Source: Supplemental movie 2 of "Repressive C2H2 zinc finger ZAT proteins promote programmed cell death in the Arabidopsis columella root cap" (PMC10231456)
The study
The authors look for transcription factors that control developmental programmed cell death in the root cap of Arabidopsis thaliana. One approach is to switch on a candidate, ZAT14, throughout the seedling with estradiol and film the living root.

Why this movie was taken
It is the control for a matching film of roots induced to make ZAT14-GFP. This line, proHTR5:XVE>>NLS-GFP, makes only GFP carrying a nuclear localisation signal, from the same ubiquitous estradiol-inducible promoter. Seedlings were grown for 5 days, then put in a chamber under an agar slab with 10 µM estradiol and propidium iodide (PI). Green is GFP. Magenta is PI, a dye that cannot cross an intact plasma membrane; its entry into a cell indicates that the membrane has become permeable. Single panel, confocal, one frame every 30 min; the printed clock, in hours after induction, runs from 06:00 to 19:30. Scale bar 100 µm.

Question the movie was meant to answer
How do root growth, the GFP signal and PI staining behave over time after estradiol induction when only nuclear GFP is expressed?

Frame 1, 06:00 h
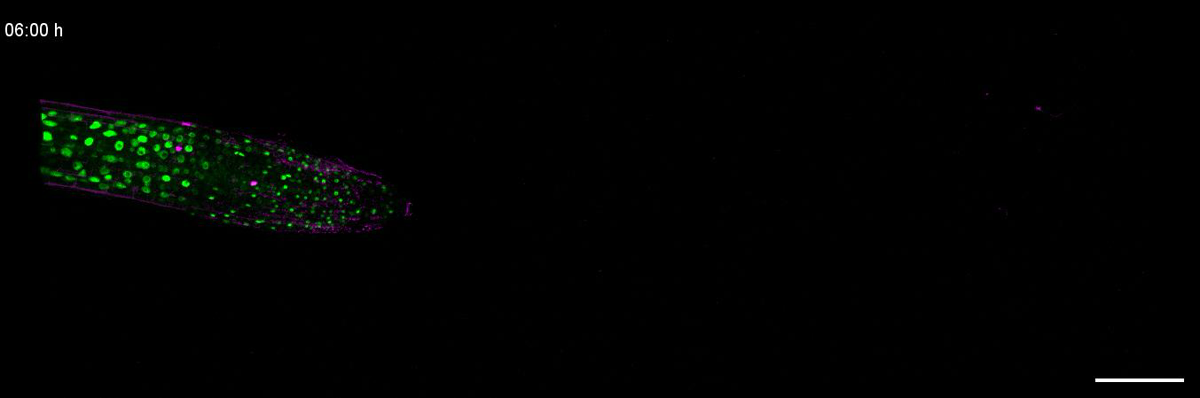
The Arabidopsis root tip grows by dividing cells in its meristem and lengthening their descendants further shootward, which pushes the tip forward. A root cap sheathes the meristem: columella at the very tip, lateral root cap along the flanks. In wild type, the oldest lateral root cap cells undergo programmed death near the end of the meristem, so some PI-permeable cells are expected even in a healthy root. Here estradiol activates the XVE transcription factor, which switches on only nuclear GFP, testing whether induction, GFP, dye or chamber alone disturbs growth or kills cells.

Six hours in, the inducible system is already working: GFP fills nuclei from the shootward end of the view almost to the tip. Many nuclei are rings, as expected if GFP is sparse in the nucleolus. Shootward nuclei are larger and brighter than those near the tip, probably because cells there are leaving division and often endoreduplicating, although uptake and focal plane could contribute to the brightness.

PI mostly marks the root's outline and the walls around the cap, where it binds without entering living cells. Three compact bright bodies, one about 180 µm and two about 270 µm behind the cap tip, probably are dead cap cells. Most cells therefore appear intact; growth cannot be judged yet.

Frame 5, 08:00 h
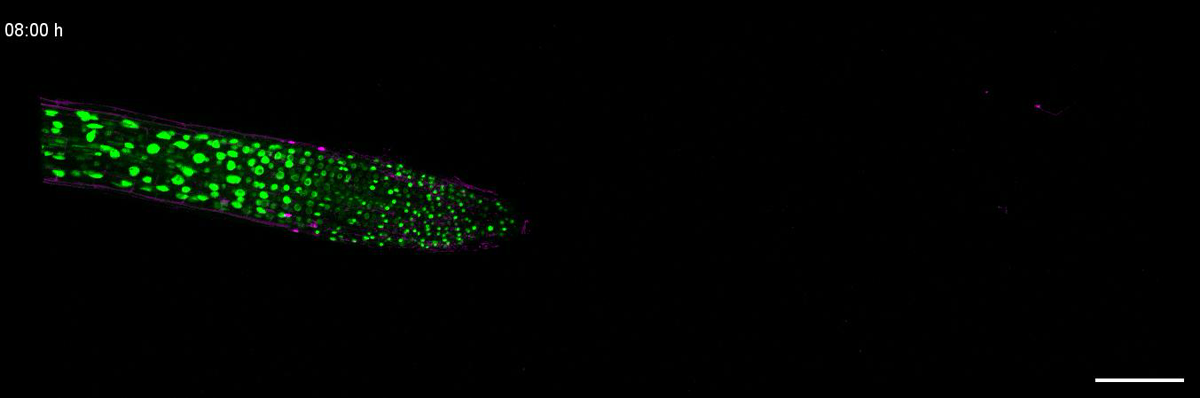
The root keeps growing while nuclear GFP builds up. Its tip advances about 130 µm in two hours, at a near-steady 30–40 µm per half hour, so induction has not stalled growth. Nuclei toward the shoot move tipward and spread apart along the axis, as expected when cells leaving the meristem take up water and elongate, pushing the tip ahead.

The estradiol response strengthens, especially in these larger nuclei, some of which now look solid; continued GFP synthesis probably explains this, although display saturation can hide nucleoli.

Cell death comes as a small burst along one flank. By 07:00 four compact PI-permeable bodies lie there in a row, roughly 235–330 µm behind the cap tip; most dim within an hour, but at least one stays bright and is carried forward with the tissue. On the opposite flank one body appears by 07:30 and a second, shootward of it, by 08:00, about 250–280 µm back. All lie near the end of the meristem and beyond, which fits normal lateral root cap death, in wild type followed by corpse clearance at the root surface (PMC11556792). Bodies that fade may be cleared or may leave focus.

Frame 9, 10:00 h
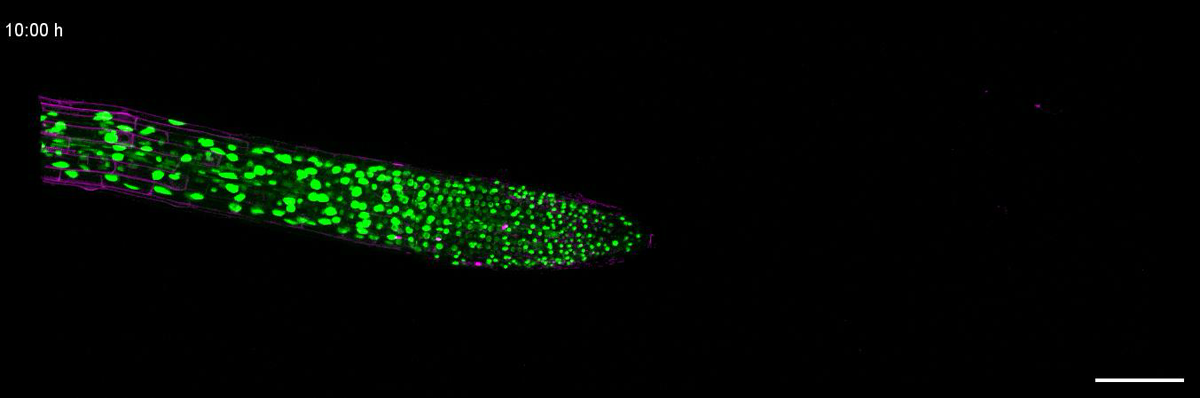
The root keeps growing through a stronger GFP response: its tip advances about 140 µm in two hours, at a steady 30–40 µm per half hour. Cells leaving the meristem carry enlarged nuclei, mostly solid with GFP, into wider spacing as they elongate. Smaller meristem nuclei also brighten, so the added GFP has not measurably slowed growth.

PI now outlines long cell files at the shootward end, becoming clearer from 09:00. The dye mainly traces walls, with faint patches at the tipward ends of a few cells, and nuclear GFP persists there, so these cells are probably alive, with more PI in their walls or a shifted focal plane. Inside the root, one short strand at the edge of the view starts to stain along its whole length by 10:00, unlike the walls around it.

Cell death near the tip remains scattered, but corpses can last. Two bodies near opposite flanks, visible since 07:00 and 08:00, ride forward with the tissue and lie about 290 µm behind the tip, so they are not cleared within two hours. Three more appear by 10:00, roughly 160–240 µm back. They are probably root cap cells; one projects over the meristem, and its layer is uncertain.

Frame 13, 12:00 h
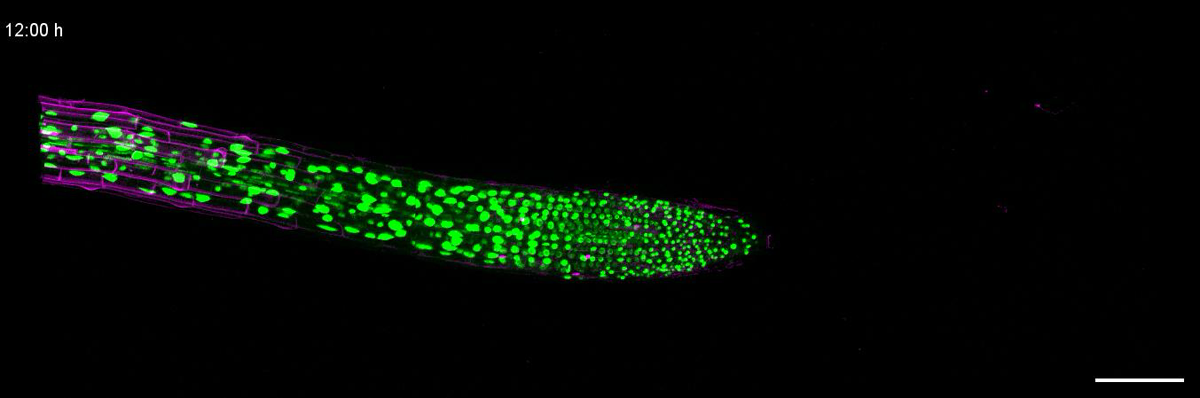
The root keeps growing while making abundant nuclear GFP: its tip advances about 130 µm, still 30–36 µm per half hour. Nuclei at the shootward edge barely shift while those nearer the tip spread apart, so water-driven elongation between them pushes the tip. The tip has also begun to turn from the line of the older root, so one side is probably elongating faster.

Mature tissues are differentiating. From 10:30 PI fills two thin parallel strands in the core with abrupt ends, and by 12:00 a further stretch of one, about 125 µm long, has brightened as a unit. These are probably protoxylem elements, which in other work build secondary walls, then rupture their vacuoles and die to become vessels (PMC12329193). GFP nuclei that look pale probably lie over stained strands or walls. Some epidermal cells bulge near one end, as in root hair initiation (PMC2396171).

Cap-associated death stays sporadic. At 10:30 a body on one flank, about 170 µm back, carries both PI and GFP. Nuclear envelope leak precedes PI entry in dying cap cells (PMC10980337), so retained GFP or optical overlap with a living nucleus are both possible. Other bodies, about 150 and 210–220 µm back, appear briefly, while one long-lived body persists.

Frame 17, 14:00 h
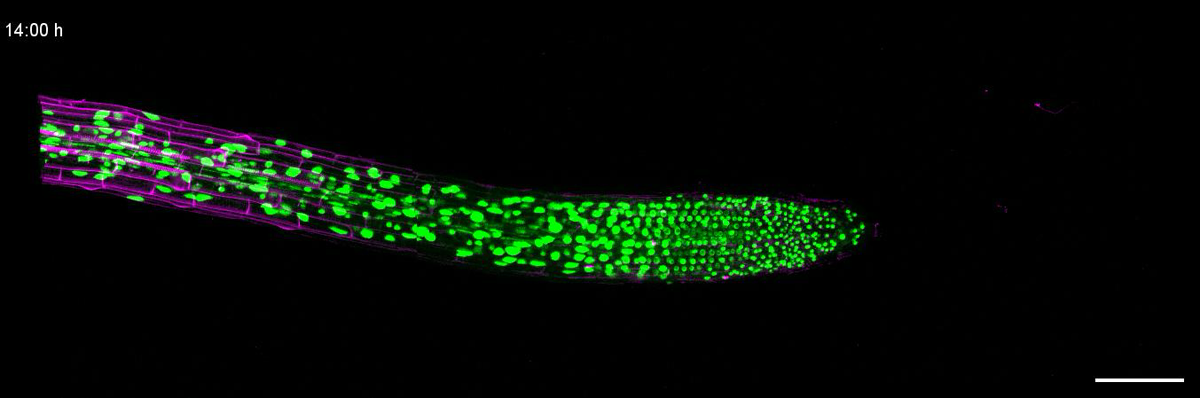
The root extends at nearly the same pace while its nuclei stay loaded with GFP: the tip advances about 120 µm, around 30 µm per half hour and at the low end of earlier rates. Older nuclei stay nearly fixed while those shootward of the meristem spread apart, so elongation still drives the advance. The tip continues to turn away from the line of the older root, probably through unequal elongation of its two sides.

The two core strands mature stepwise. Further segments become strongly PI-stained at about 12:30–13:00, and by 14:00 one strand has gained a whole stretch about 110 µm long. This unit-by-unit advance fits protoxylem elements dying one after another, a normal death unrelated to the root cap. Around them PI-outlined walls extend tipward roughly in step with growth, suggesting that staining follows cell maturation, although dye exposure could contribute. Nuclear GFP persists there, arguing against widespread death.

Cap-associated death stays sporadic. From 12:30 to 13:30 a PI-positive body near one flank, overlapping GFP, travels with the tip about 150 µm back; by 14:00 it is lost. Other bodies, about 120–260 µm back, mostly last a frame or two, through clearance or focus changes, but the long-lived one still persists about 340 µm back.

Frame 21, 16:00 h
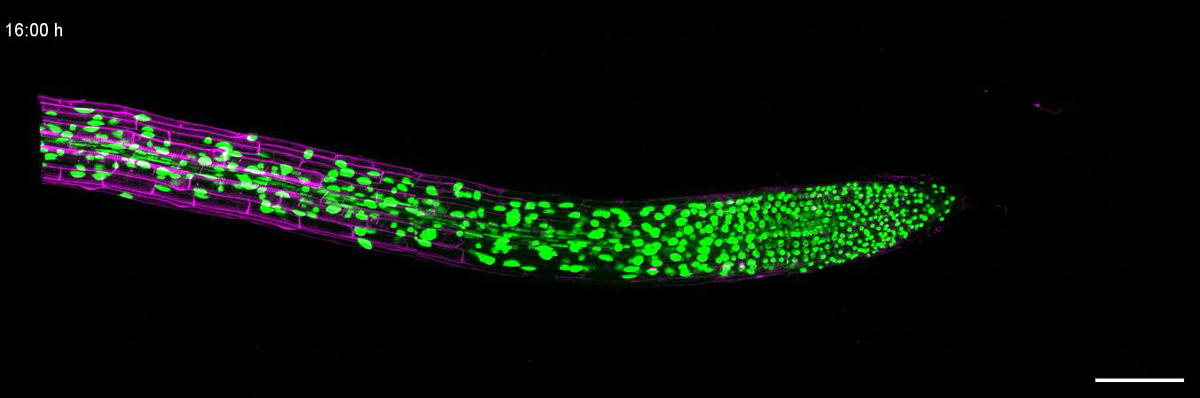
The root is still extending, though slightly more slowly: its tip advances about 110 µm, or 25–30 µm per half hour, below the 30–40 µm seen early on. Nuclear GFP is still rising in the meristem, so this modest decline does not look like damage, although long confinement under agar, dye or light could contribute. Nuclei behind the meristem keep spreading apart, and the curve there deepens as the tip swings toward one flank, probably because one side elongates faster.

Membrane failure near the tip stays confined to a few cells. A compact PI body appears near a flank at 15:30, about 260 µm back, and travels with the tip to 16:00; it partly overlaps a GFP nucleus but sits a few micrometres to one side, so it may be a corpse over a living cell. Another, on the opposite flank about 135 µm back, is prominent only at 15:30. Both fit lateral root cap death.

One core strand stains two more whole segments, each about 110–125 µm long, by 15:00 and 16:00, consistent with further protoxylem elements maturing. PI-lined walls extend tipward too, and the nuclei among them retain GFP, so overlap with stained walls and strands is likelier than widespread death.

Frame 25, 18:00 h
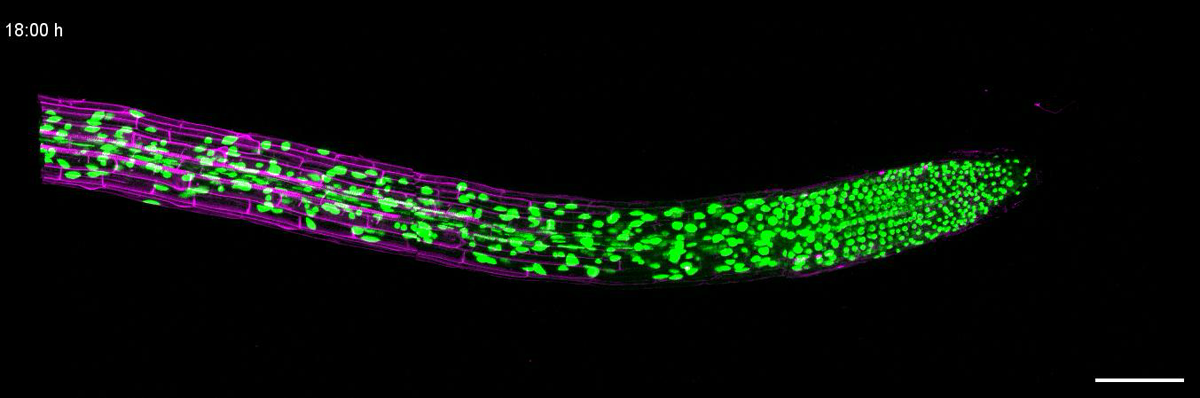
The root is still growing but has slowed further: the tip advances about 90 µm, a little over 20 µm per half hour. Expanding cells still drive it, as nuclei behind the meristem spread apart while mature ones stay put. PI-lined walls extend tipward about as far as the tip advances, so maturation keeps pace. In the core, one strand gains about 180 µm of PI staining by 17:00, ending about 600 µm behind the tip, closer than the roughly 660 µm at 14:30. If these strands are protoxylem, vessel death is moving nearer the tip, as expected when cells spend longer covering the same distance. Strong nuclear GFP argues against widespread death, but this film cannot separate confinement, dye, light or prolonged GFP induction as causes of slowing.

Isolated PI-permeable cells still appear along the flanks. Two become prominent by 18:00 on one side, roughly 130 and 180 µm back, probably dying lateral root cap cells. On the other flank, the PI body first seen at 15:30 beside a GFP nucleus persists about 270 µm back, lagging slightly as tissue expands between it and the tip. The body that appeared at 07:00 is now over 400 µm back, so a corpse can outlast 10 h and enter the elongation zone.

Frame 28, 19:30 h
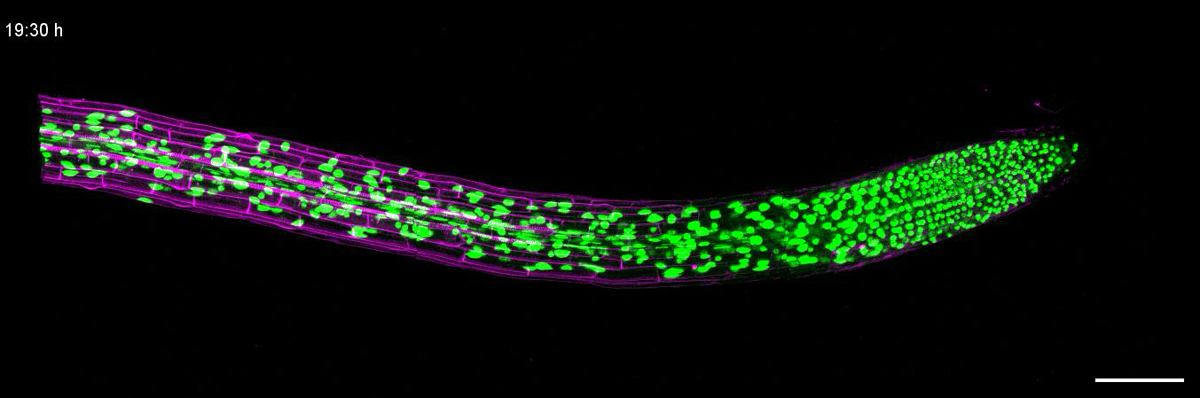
The root is still growing at the end of the film, but at its slowest so far: the tip advances about 60 µm in 90 min, roughly 20 µm per half hour, around half the early maximum. Elongating cells still push it, as nuclei behind the meristem spread apart and the tip keeps swinging toward the same flank. Both core strands gain another PI-stained stretch by 18:30–19:00, ending about 600 µm behind the tip. PI-lined walls creep tipward again, so the zone of elongating cells may be shortening, though the cause of slowing remains unresolved.

Cells at the tip and meristem keep strong nuclear GFP without widespread PI entry, arguing against mass death after 19.5 h of induction. The two flank bodies prominent at 18:00 are lost by 18:30, through clearance or focus change. The opposite PI body beside a GFP nucleus remains traceable, about 280 µm back, still lagging slightly behind the advancing tip. This control therefore shows sustained GFP with scattered, probably developmental, cap cell death, stepwise maturation of what is probably protoxylem, and gradually slowing growth.

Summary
The root grows by dividing cells in its meristem and elongating their descendants shootward, while root cap sheathes the tip. Estradiol activates XVE, which switches on nuclear GFP. By 06:00 GFP already fills most nuclei; by 10:00 they are brighter, and many look solid as GFP accumulates or the display saturates. Nuclei behind the meristem spread apart while mature ones stay nearly still, so elongation drives the tip forward by roughly 800 µm in 13.5 h. Growth runs at 30–40 µm per half hour until about 12:00, then slows to about 20 by 19:30, and from about 11:00 the tip gradually turns toward one flank. Throughout, isolated bodies along the flanks take up PI, mostly 120–300 µm behind the tip, with a row of four on one flank at 07:00; they are probably lateral root cap cells undergoing normal death. From 09:00 PI also outlines maturing cell files. From 10:00 two strands in the core stain segment by segment toward the tip, probably protoxylem elements completing their own programmed death, while nuclear GFP persists around them.

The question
The movie answers this clearly for the overall pattern, partly for causes. With only nuclear GFP expressed, growth continues throughout but declines gradually (compare 06:00–10:00 with 16:00–19:30). GFP is present at 06:00, stronger by 10:00, and its signal in the tip and meristem keeps rising to 19:30. PI entry near the tip stays limited to scattered cells (06:00, 07:00, 10:00, 16:00), with no mass death. Growing PI signal in the mature region (10:00–19:30) follows walls and the two core strands. In the matching ZAT14-GFP film whole cells behind the meristem fill with PI from about 10:00 and the tip then advances only about 100 µm, against about 510 µm here. One root, without an uninduced comparison, cannot show whether GFP, estradiol, dye, light or confinement causes the slowing, and PI alone cannot identify the dying cells' layer.

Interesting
First, some PI bodies are long-lived: one stays traceable from 07:00 to 18:00, drifting from about 265 to over 400 µm behind the tip, and another from 15:30 to 19:30, while others vanish within an hour. Corpse clearance may vary between cells. Confidence is high for persistence and low for layer and cause, since these bodies sit beside or over GFP nuclei rather than clearly within them. Faster z-stacks with a lateral root cap marker, in wild type and a *bfn1* mutant, would test it.

Second, the core strands brighten in whole stretches about 75–185 µm long, and their ends lie about 700 µm behind the tip at 12:30–15:00 but nearer 600 µm by 19:00, as growth slows. Cells may be maturing closer to the tip. PI-lined walls give weaker support, ending roughly 600 µm back at 14:00 and 550 µm at 19:30. Confidence is moderate for stepwise maturation and low for a shorter elongation zone, because elements switch in large steps and dye accumulates with time. A protoxylem marker and cell lengths, in induced and mock-treated roots, would test it.

Third, the root bends steadily toward one flank, implying faster elongation on the other. Gravity, touch or uneven agar contact could be responsible. The bend is clear, its cause unknown. Rotating the chamber, or imaging an auxin reporter such as DII-VENUS beside a spectrally distinct nuclear marker, could separate these.

